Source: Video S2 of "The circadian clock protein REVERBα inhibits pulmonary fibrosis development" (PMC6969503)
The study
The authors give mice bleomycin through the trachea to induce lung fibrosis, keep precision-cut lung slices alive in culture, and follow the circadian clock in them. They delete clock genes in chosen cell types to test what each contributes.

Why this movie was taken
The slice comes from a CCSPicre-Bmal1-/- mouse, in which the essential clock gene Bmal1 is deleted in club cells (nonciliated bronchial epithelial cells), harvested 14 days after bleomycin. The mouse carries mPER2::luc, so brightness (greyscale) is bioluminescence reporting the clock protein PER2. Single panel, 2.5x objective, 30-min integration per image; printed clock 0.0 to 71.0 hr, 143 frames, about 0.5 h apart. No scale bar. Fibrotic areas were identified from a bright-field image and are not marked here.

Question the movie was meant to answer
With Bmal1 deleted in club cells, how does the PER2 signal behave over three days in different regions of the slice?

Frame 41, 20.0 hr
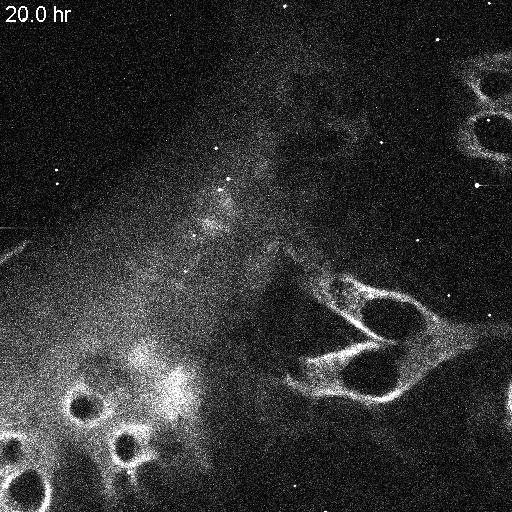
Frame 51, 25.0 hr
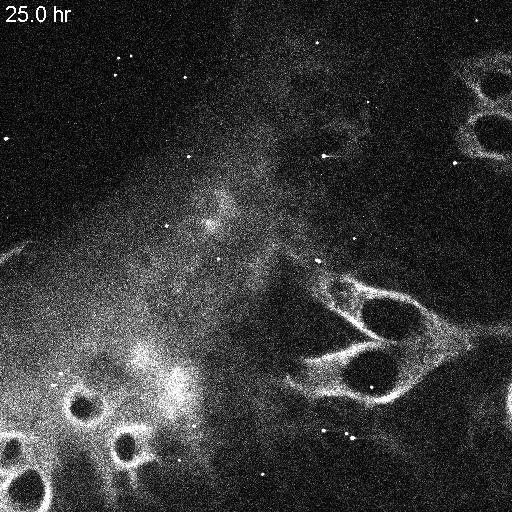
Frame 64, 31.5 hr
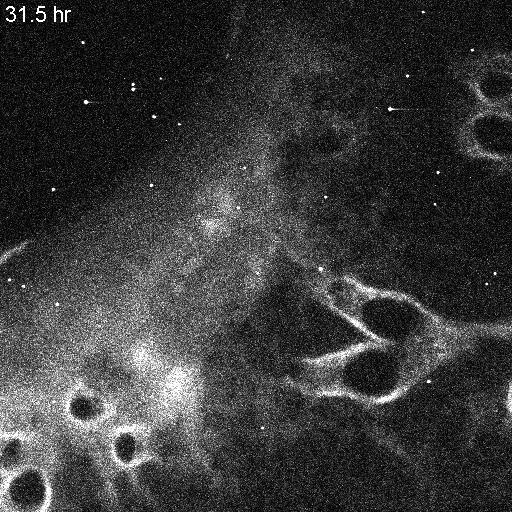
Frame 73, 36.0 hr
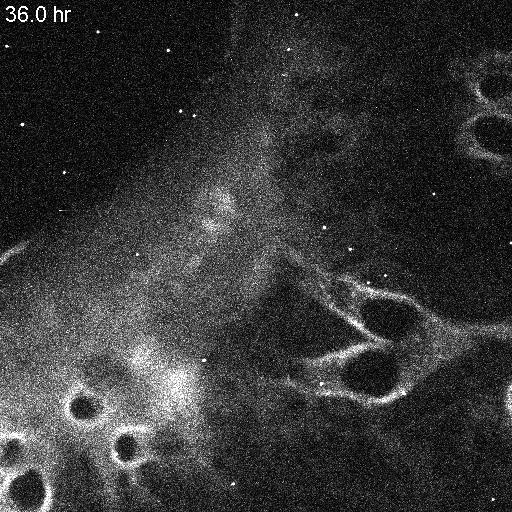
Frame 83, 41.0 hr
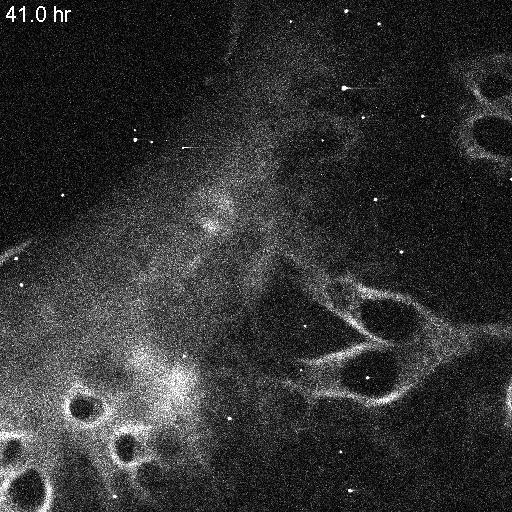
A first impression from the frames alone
Lumen walls keep making PER2 but lose the daily cycle, while tissue touching them keeps cycling. Seen: the walls reach one broad high near 24 hr, then decline slowly to 71 hr. The dense band and alveolar tissue go low near 21 hr, high near 31 hr, low near 44-45 hr, weakly high near 54-56 hr and low again by about 68 hr. Known: without Bmal1 the core loop should fail, but Per2 can be driven by other factors. Inference: the walls are airway lining that has lost its coherent clock. Neighbouring BMAL1-positive cells, only a wall's thickness away, neither impose their rhythm on the walls nor lose it themselves. That lack of local entrainment in either direction is the more interesting point.

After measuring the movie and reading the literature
Airways without Bmal1 mostly stop cycling; neighbours continue
In one lung slice whose airway club cells lack the clock gene Bmal1, 8 of 10 airway-like structures glow through a single slow surge and then stay lit without a clear daily rhythm, while the tissue beside them keeps a roughly 24-hour cycle; the paper's own supplementary figure already plots this.

Bronchiole walls in this slice come from a mouse whose club cells lack Bmal1, and most behave unlike the tissue around them. In 8 of 10 ring or wall structures, PER2 light rises from a dip near 4.5 h to one peak at 22-27.5 h and then declines without another peak. Fibrotic band and alveolar tissue peak near 31-33 and 55 h, with troughs near 19-20 and 44-45 h. After 30 h the daily component is about 1-4% in those walls, 7-10% in the band and 16-17% in alveolar tissue. Drift correction does not change this. Two structures go against the pattern: one at the frame edge (second peak at 48.5 h, about 4%) and one faint ring with the timing of its surroundings (6-7%).

Control walls behave differently. By the same rule, 15 of 15 walls in the wild-type and Pdgfrb-Bmal1-/- slices have a second peak, at 9-32% amplitude. Flat walls therefore go with club-cell deletion in these three slices, and Bmal1-null peripheral explants are known not to cycle. The cause remains inferred: there is no stain, single-cell view or second animal. Cells cycling out of step remain possible. Implanted rhythms show that I would detect desynchrony with up to about 20 cells per patch, but not reliably with 50 or more.

The first reader's more interesting claim was that neither tissue entrains the other. Around the one wall system tested, adjacent tissue keeps roughly the absolute amplitude of distant tissue, so the wall does not visibly silence it. A two-hour phase lag above the wall, from poor fits, is the exception. In the other direction the wall's small wobble has the phase of the neighbouring tissue, which light spill or weak drive could both give. Strong drive is excluded. Absence of coupling is not shown, because a cell without BMAL1 may be unable to express an imposed rhythm.

The paper already plots the result. SI Fig. S2A shows this slice with one-hump bronchioles and cycling parenchyma, representative of three experiments; the passages read discuss only parenchymal amplitude. Its heat maps mark the bronchioles as high-amplitude and phase-shifted, which most likely describes the surge rather than a rhythm. A related study found arrhythmic bronchioles within rhythmic parenchyma after airway loss of both REV-ERBs. The observation is real, expected and in print; what I add is a count and bounds. A weak lead is two lumen-free areas with partly wall-like kinetics.

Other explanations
1. Wall cells still cycle but out of step, about 10% (raised after a new test). In 121 wall patches of about 22 um, incoherent 24-h amplitude is 4.8, against 3.3-3.4 at 12-16 h; a similar rise occurs in the cycling band. Implanting 25% rhythms at random phase gives 26.3 for 1 cell per patch, 9.5 for 10, 7.6 for 20, 6.1 for 50, 5.5 for 100. So the test would detect desynchrony with up to about 20 cells per patch but not reliably at 50 or more, which is possible through the slice depth. Against the rival: all 15 control walls still show a collective second peak.
2. One heavily damped true cycle from residual BMAL1 or incomplete deletion, about 8%. For: the 22-27.5 h peak is near the control wall peaks (23-28.5 h), and 2 of 10 structures have a second peak. Against: S2 walls are at a trough at 4.5 h when control walls are still high and lack the control trough at 13-17 h.
3. Optical, drift or display artefact, below 2%: cycling tissue lies in the same frames and drift correction leaves the result.
4. Walls are vessels rather than airways, below 5%: the paper labels bronchioles as a class, and its bright-field shows open lumens at the central walls; individual rings unverified.
Rivals 1 and 2 can coexist with partial deletion.

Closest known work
Nearest: PMC6969503 itself (opened), same slice and same traces. What is left as new is only quantification: 8/10 versus 0/15 structures, a bound on wall rhythm, and the unchanged tissue amplitude near one wall.
PMC5983347 (opened at passages): Ccsp-icre loss of REV-ERBalpha DNA binding plus REV-ERBbeta disrupts bronchiole PER2::Luc, 'confined to the bronchioles', parenchyma retained. Same reporter, Cre and spatial result; different clock gene, no bleomycin.
PMC2953532 (opened at passages): all Bmal1-/- peripheral tissues tested failed to generate PER2::LUC rhythms, explants included lung; no wild-type neighbours in the tissue.
PMC6355062 (opened at passages): describes Ccsp-Bmal1-/- losing gated CXCL5 and neutrophil responses, citing Gibbs 2014, which I could not open and which may already show this bronchiole trace (lead only).
PMC13649646 (opened at passages): Ccsp-Bmal1 KO airway cultures lose barrier rhythm; no PER2 imaging found.

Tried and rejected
Free-period cosinor on walls ran to the 33.5 h search limit, fitting the surge, so not used as a period. Cosinor from 20 h gives walls 5%, inflated by the surge; windows from 28-36 h used instead. Two-template unmixing describes alveolar tissue (R2 0.58), band mid (0.45) and the bright patch (0.57) poorly, so fractions are rough. Pixel phase map: many wall pixels fail R2 0.4. Desynchrony spectrum: no clear excess, but the implant test shows it is blind at about 50 or more cells per patch. Distance test: relative amplitude falls near the wall, where glare raises the mean; absolute amplitude does not clearly fall. Above the wall, phase is about 2 h later near than far (9.5-10.7 versus 8.2 h, R2 0.5-0.7 near), against a perfectly flat phase; not claimed as a wall effect because fits are poor and absent below. Right-edge structure and faint ring kept in the count as exceptions. Literature searches on peripheral coupling gave nothing closer.

